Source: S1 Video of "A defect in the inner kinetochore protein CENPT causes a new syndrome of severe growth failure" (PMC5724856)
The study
The authors investigate a homozygous CENPT splice-site variant found in two siblings with severe growth failure. They examine patient-derived cells and knock down the zebrafish gene cenpt with splice-blocking morpholinos, looking at body growth and at cell division.

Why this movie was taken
It belongs to the live imaging of mitosis in knock-down embryos. A Tg(h2afv:GFP) zebrafish embryo, in which GFP-tagged histone 2A labels the chromatin (shown here in greyscale), was injected at the 1-cell stage with Mo12, a morpholino targeting the exon 12–intron 12 junction of cenpt. The embryo was dechorionated, mounted in an agarose well under methylcellulose and imaged whole on a confocal microscope before gastrulation (3–8 hours post fertilization). Embryos were generally filmed for about 1 hour each. There is a single panel, 184 frames, with no control embryo alongside; frame interval and scale are not given.

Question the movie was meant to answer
How do nuclei and chromosomes behave through successive divisions in an early embryo with cenpt knocked down?

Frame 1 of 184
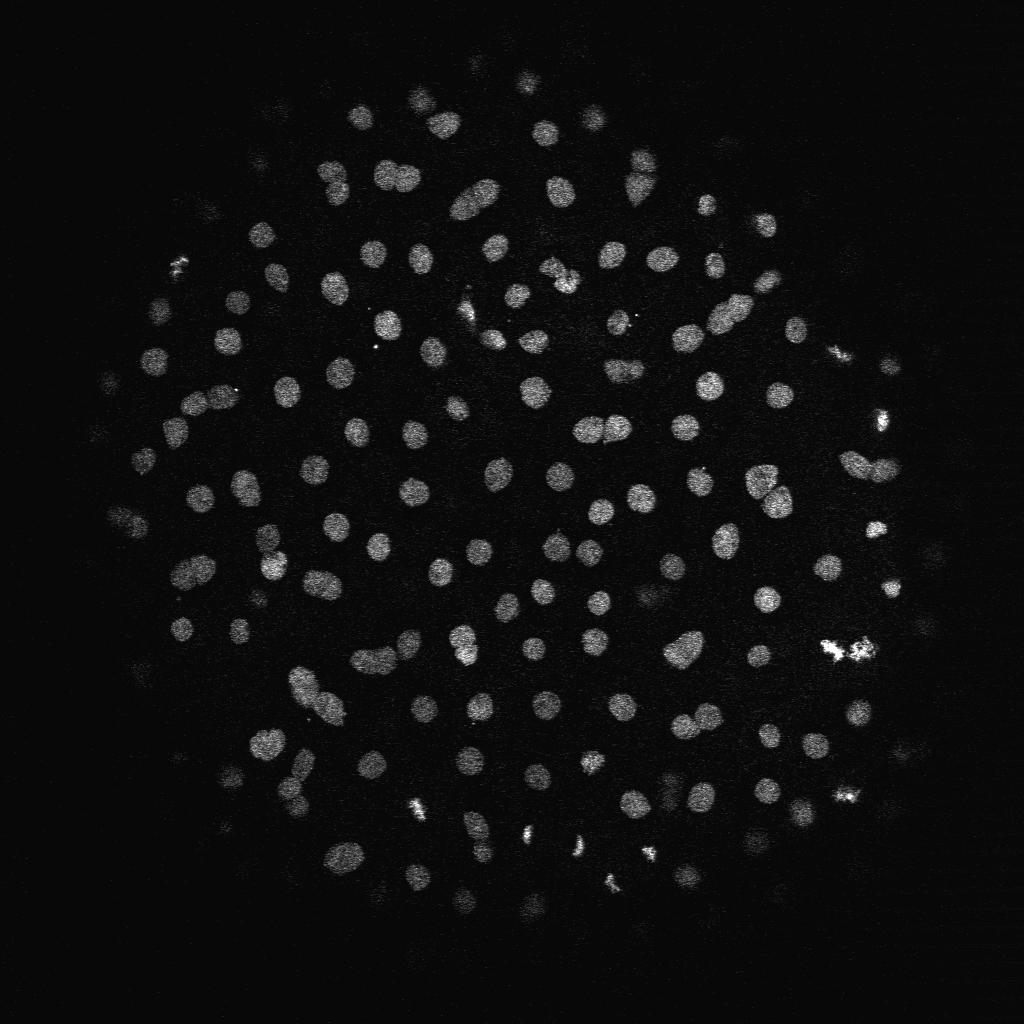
This is the blastoderm of a pre-gastrula zebrafish embryo, a cap of cells dividing quickly on the yolk, with GFP-histone marking only the chromatin. In each division, chromosomes condense, kinetochores assembled on centromeres attach them to spindle microtubules, and sister chromatids separate into two daughter nuclei. CENPT helps link centromeric chromatin to the outer kinetochore, which grips the microtubules. The cenpt morpholino should weaken that link, although maternal protein may cushion the loss. The test is whether chromosomes still align and separate cleanly.

Most cells are now in interphase, with rounded, evenly labelled nuclei. Mitosis is clustered near the edge of the cap, where compact, bright chromatin bars are metaphase plates or sister sets that have already separated; one frame cannot always tell them apart. Cycles are therefore not in step across the embryo, perhaps because a mitotic wave is travelling through it.

The population already looks irregular. Many nuclei touch in pairs or are bilobed, some are much larger than their neighbours, and a few small chromatin specks lie beside nuclei, possibly micronuclei. Two large, ragged condensed masses sit side by side near one edge, perhaps a paired nucleus entering mitosis together. Earlier failed segregation or cytokinesis could explain these pairs, but unseen cell borders, overlapping cells and the missing control leave that open.

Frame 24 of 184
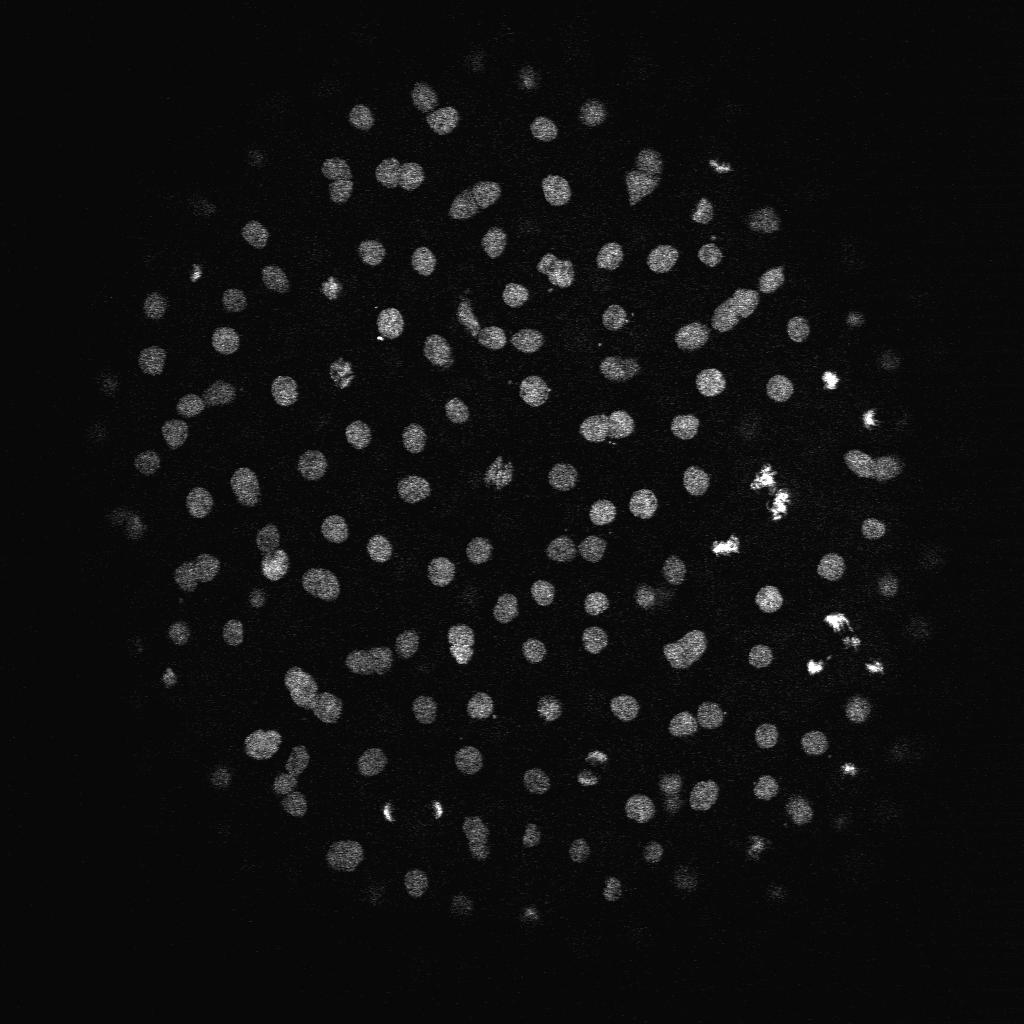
The paired mass near the margin now attempts division as one unit, and its segregation fails. Its two ragged halves merged into a single broad plate, which then broke into three or four unequal chromatin masses pulling in different directions, with material left between them. That fits a multipolar spindle, probably built on extra centrosomes inherited after failed cytokinesis, and strengthens that reading of the pairs. Weak kinetochore attachment could add the stragglers.

Another touching pair condensed almost together and stays linked by a thin chromatin strand, suggesting a shared cytoplasm. Their large neighbour followed slightly later.

Segregation is not abolished: a lower-edge plate split into two clean crescents, and a second plate close to it has just opened into two parallel sets, so some cells retain working kinetochores, perhaps through maternal or residual CENPT. Several edge bars decondensed into single rounded nuclei without splitting, so they were probably sister sets that had already separated. Most nuclei remain in interphase, while a few interior ones begin condensing, so entry stays asynchronous.

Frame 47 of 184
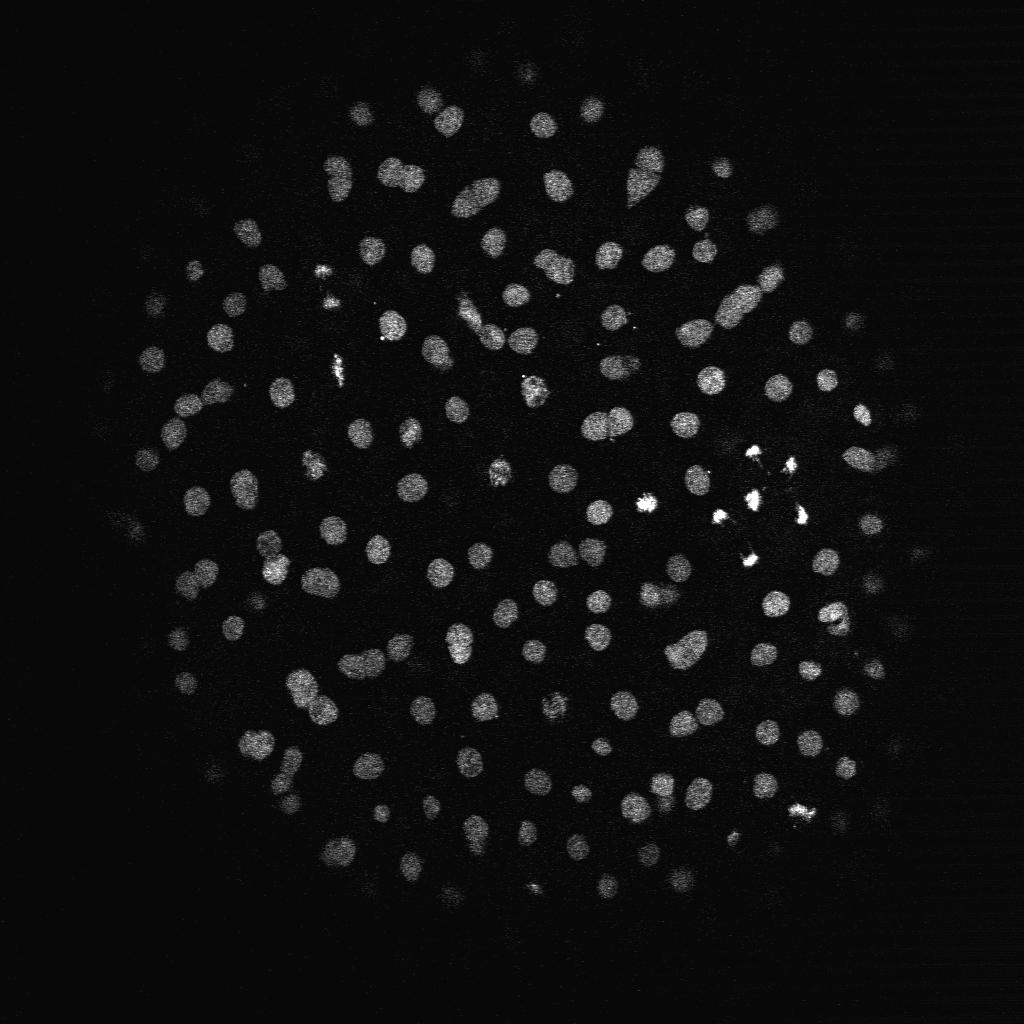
The touching pair by the margin behaves as one cell with extra spindle poles. Its two chromosome sets join in one branched plate, then part into four compact masses with thin chromatin trailing between them. That fits a tetrapolar spindle in shared cytoplasm, probably from doubled centrosomes. Their neighbour aligns a single plate and enters anaphase in step with the pair, but chromatin strands stretch between its halves, so even bipolar anaphase is not clean.

The earlier multipolar division has rebuilt unequal nuclei: a lobed one that seems to have taken in lagging chromatin, and two smaller ones, probably aneuploid.

Two interior cells that condensed early in the interval held thin plates until a frame or two ago, and each has just opened into a mottled, rounded mass. This is probably the first moment of anaphase, when sisters begin to part along the whole plate before two sets can be told apart.

Other cells still succeed: the lower-edge crescents are now two small round nuclei. An upper-left plate has just split, while its neighbour, which condensed with it, still holds a plate.

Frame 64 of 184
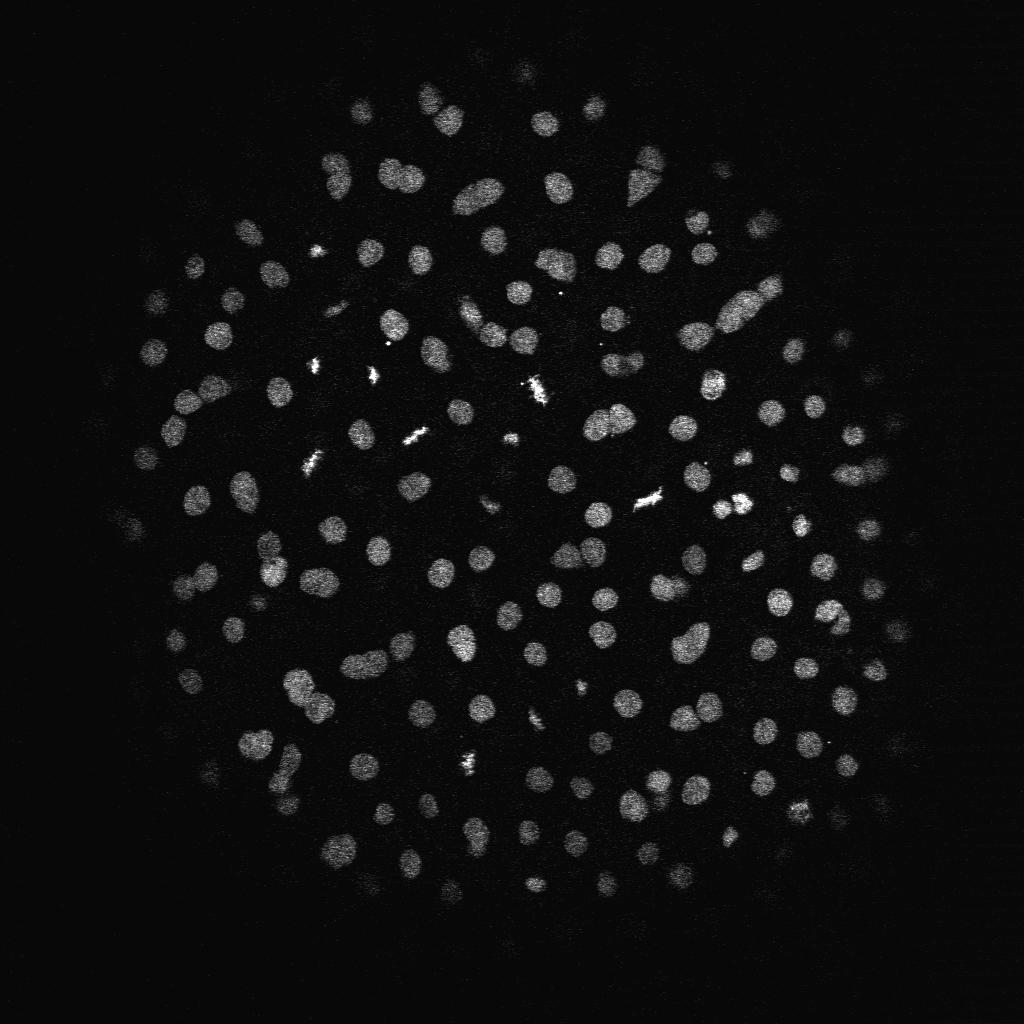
Mitosis is spreading through the interior, and most cells there still build a plate and separate their sisters. Three divisions have finished or begun cleanly: the second upper-left plate parted into two compact sets, and so did the two mottled interior bodies, which fits that stage being anaphase onset. The ragged plate near the lower margin has just opened into the same mottled form, so its sisters are probably starting to part.

At the tetrapolar site, every chromatin mass is swelling into a small nucleus, so the cell exits mitosis despite bad segregation. Two masses from different spindles, one from the tetrapolar division and one from the neighbour that divided in step with it, came together as a touching pair, so such pairs need not be unseparated sisters; missing membranes between them could permit this.

Several newly condensed cells hold plates. One central plate has a speck outside it. That speck already lay beside the nucleus before its chromosomes condensed, so a micronucleus or an older fragment is likelier than an unattached chromosome. Most large bilobed nuclei remain in interphase.

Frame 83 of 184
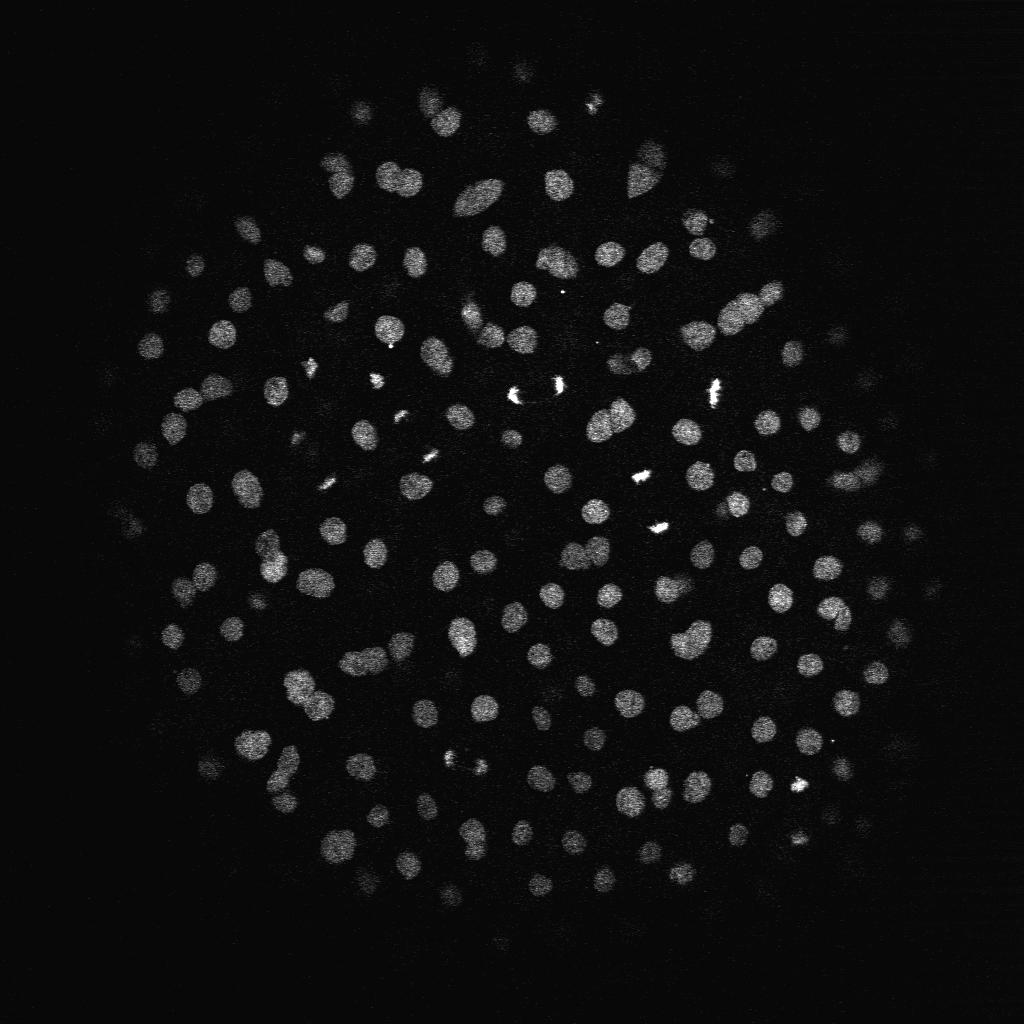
Interior cells that had aligned plates now separate them into two sets, so kinetochores can still drive bipolar anaphase, but some sisters disjoin untidily. In the right-hand central cell, the plate briefly opens into a mottled body before two compact sets part, with a thin strand between them for a few frames. Two plates toward the opposite side split similarly, so partial CENPT function probably remains. The mottled plate near the lower margin likewise parted within two frames; one sister set at first lay out of focus.

The central plate with the outlying speck starts anaphase about ten frames after these, but it also condensed later, so this is not a clear delay. A thin chromatin arc still spans its sisters, which could be lagging or bridged chromosomes; the speck's fate is unclear. In the lower interior, another cell tightened a ragged plate and has just separated it, about 20 frames after condensing, with faint strands between its sets. Most of these cells took about that long, so ragged alignment did not visibly hold anaphase back.

At the tetrapolar site the small nuclei round up, while one of the touching pair dims behind its partner, probably moving out of focus. A neighbouring cell to the right of the central division condenses and holds a plate; most large lobed nuclei stay in interphase.

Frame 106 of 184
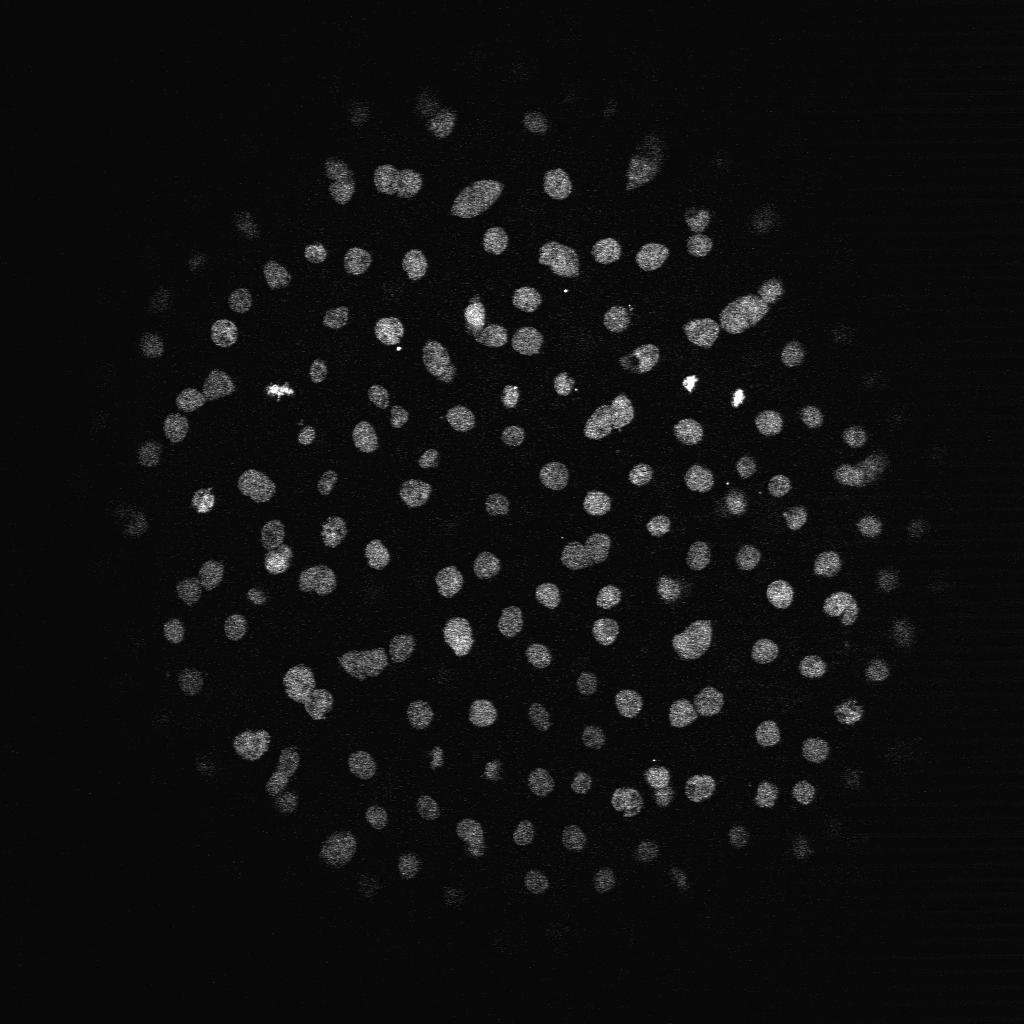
Most of the dividing interior cells have left mitosis: their separated chromatin sets relax into small, rounded nuclei. This includes the right-hand central cell and its counterparts on the opposite side. The cell right of the central division held its plate well into the interval, then parted it within two or three frames into two compact sets without a lasting bridge; they are still condensed. That abrupt split suggests its kinetochores attached well enough to satisfy the spindle checkpoint, provided the embryo is past the mid-blastula transition, when zebrafish cells acquire one (PMC4351100).

The central bridged cell also exits with two nuclei. Its thin arc has gone, so the bridge probably resolved, broke or left focus; tiny specks beside the daughters could be stranded chromatin, although one speck lay outside this nucleus before it divided. In the lower interior, the pair that had just separated moves farther apart and decondenses into small nuclei, leaving its strands no longer visible.

A left-hand interior cell has condensed into a broad, ragged plate, and its neighbour is entering mitosis, so timing remains staggered. Most large nuclei stay in interphase. Two lobed ones look smoother, perhaps because lobes fuse, though rotation could do this.

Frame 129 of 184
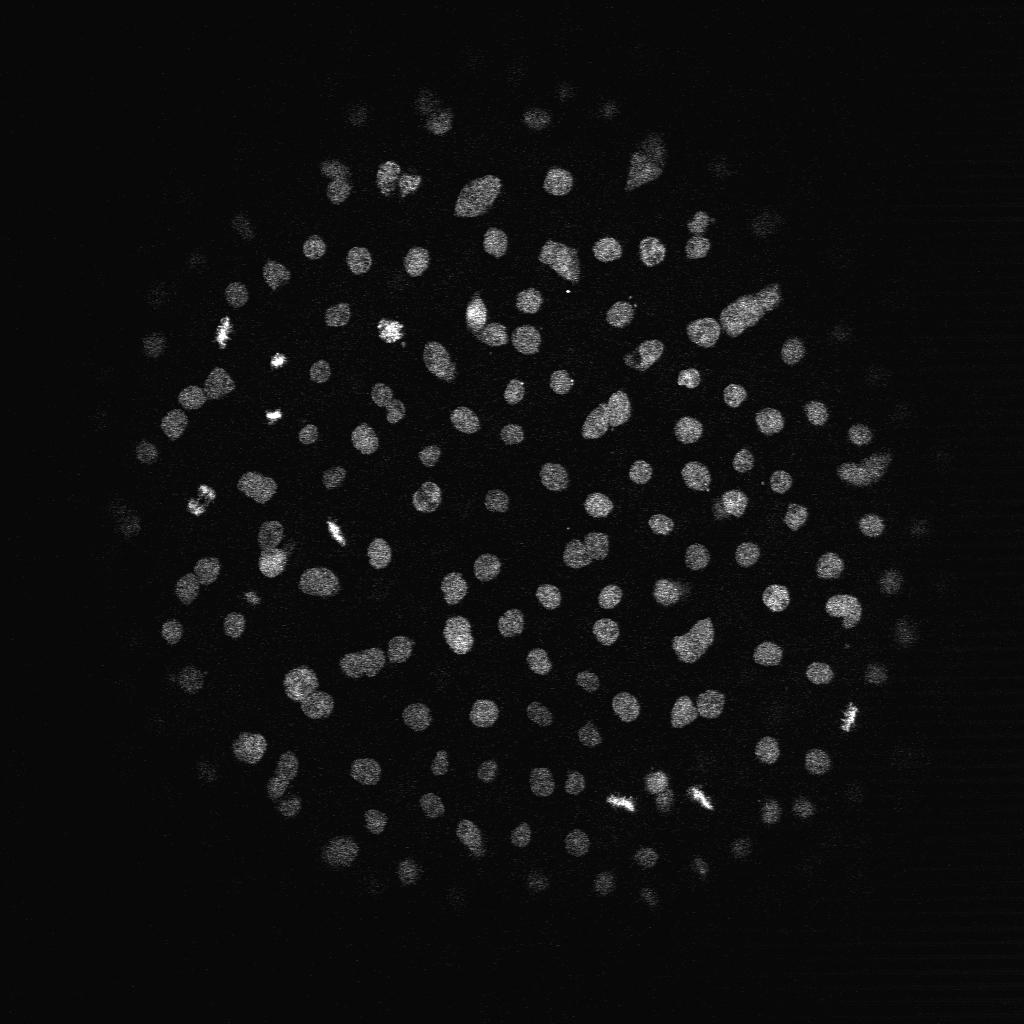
A second cluster of cells enters mitosis, and those that complete it still separate their chromosomes into two. The broad, ragged left-hand plate tightened, then split quickly into two compact sets that moved apart with no lasting bridge, so raggedness did not predict failure. Its neighbour nearer the margin held a plate for most of the interval and opened only a frame or two ago; its parallel sisters are still joined at the ends, as others here are at the very start of anaphase. An inner left cell, which condensed a few frames later, still holds its plate.

Two lower cells condensed nearly together and hold slightly ragged plates, as does one by the right margin, and another has a plate near the left edge. An upper interior nucleus has become a lumpy prometaphase mass. A speck beside it, dimmer now, already lay outside the nucleus during interphase, so it is probably not a chromosome that missed this plate.

A new touching pair has formed in the left interior. Two small nuclei from different divisions, whose anaphases came about 20 frames apart, drifted together and now meet. Such pairs can therefore arise without a failed split of sisters; shared cytoplasm could allow it, but the unmatched timing argues for separate cells pressed together or overlapping in depth. Most large lobed nuclei remain in interphase, perhaps because they cycle slowly.

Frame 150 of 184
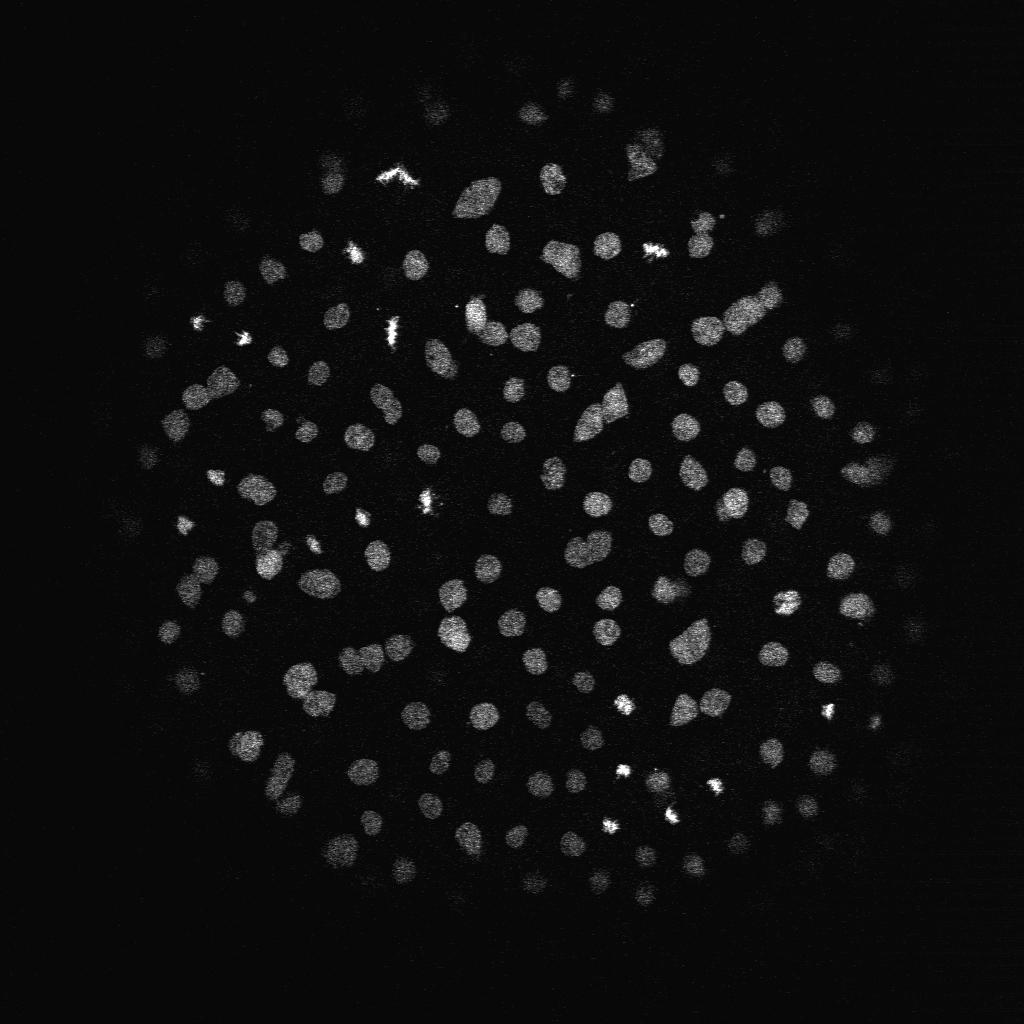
The paired nucleus near the upper margin now enters mitosis as one unit, repeating the fate of the earlier pairs. Its two bodies condensed together early in the interval and merged into a single bent, branched plate, which is still unsplit. That bend suggests three or more spindle poles, probably from doubled centrosomes in shared cytoplasm, though no poles are labelled.

Single-nucleus cells fare better. The left-hand cell in early anaphase parted its joined sister ends within two or three frames, and the inner left plate split soon after. Both lower plates and the right-margin plate then parted into two compact sets after a brief mottled opening; one right-margin sister is dim, probably out of focus. The left-edge cell is the exception: a chromatin bridge stretched thin between its sisters for about three frames, then gave way, leaving short tails on both sets. Dicentric or still-entangled chromosomes could cause this, or a merotelic attachment on a weak kinetochore. Residual CENPT may suffice for the rest.

The upper interior prometaphase mass has tightened into a plate and, about 20 frames after condensing, has not yet divided, which is within the usual time here; the old speck beside it comes and goes from focus. Several interior cells have newly condensed, while one at the right is still in a slow prophase.

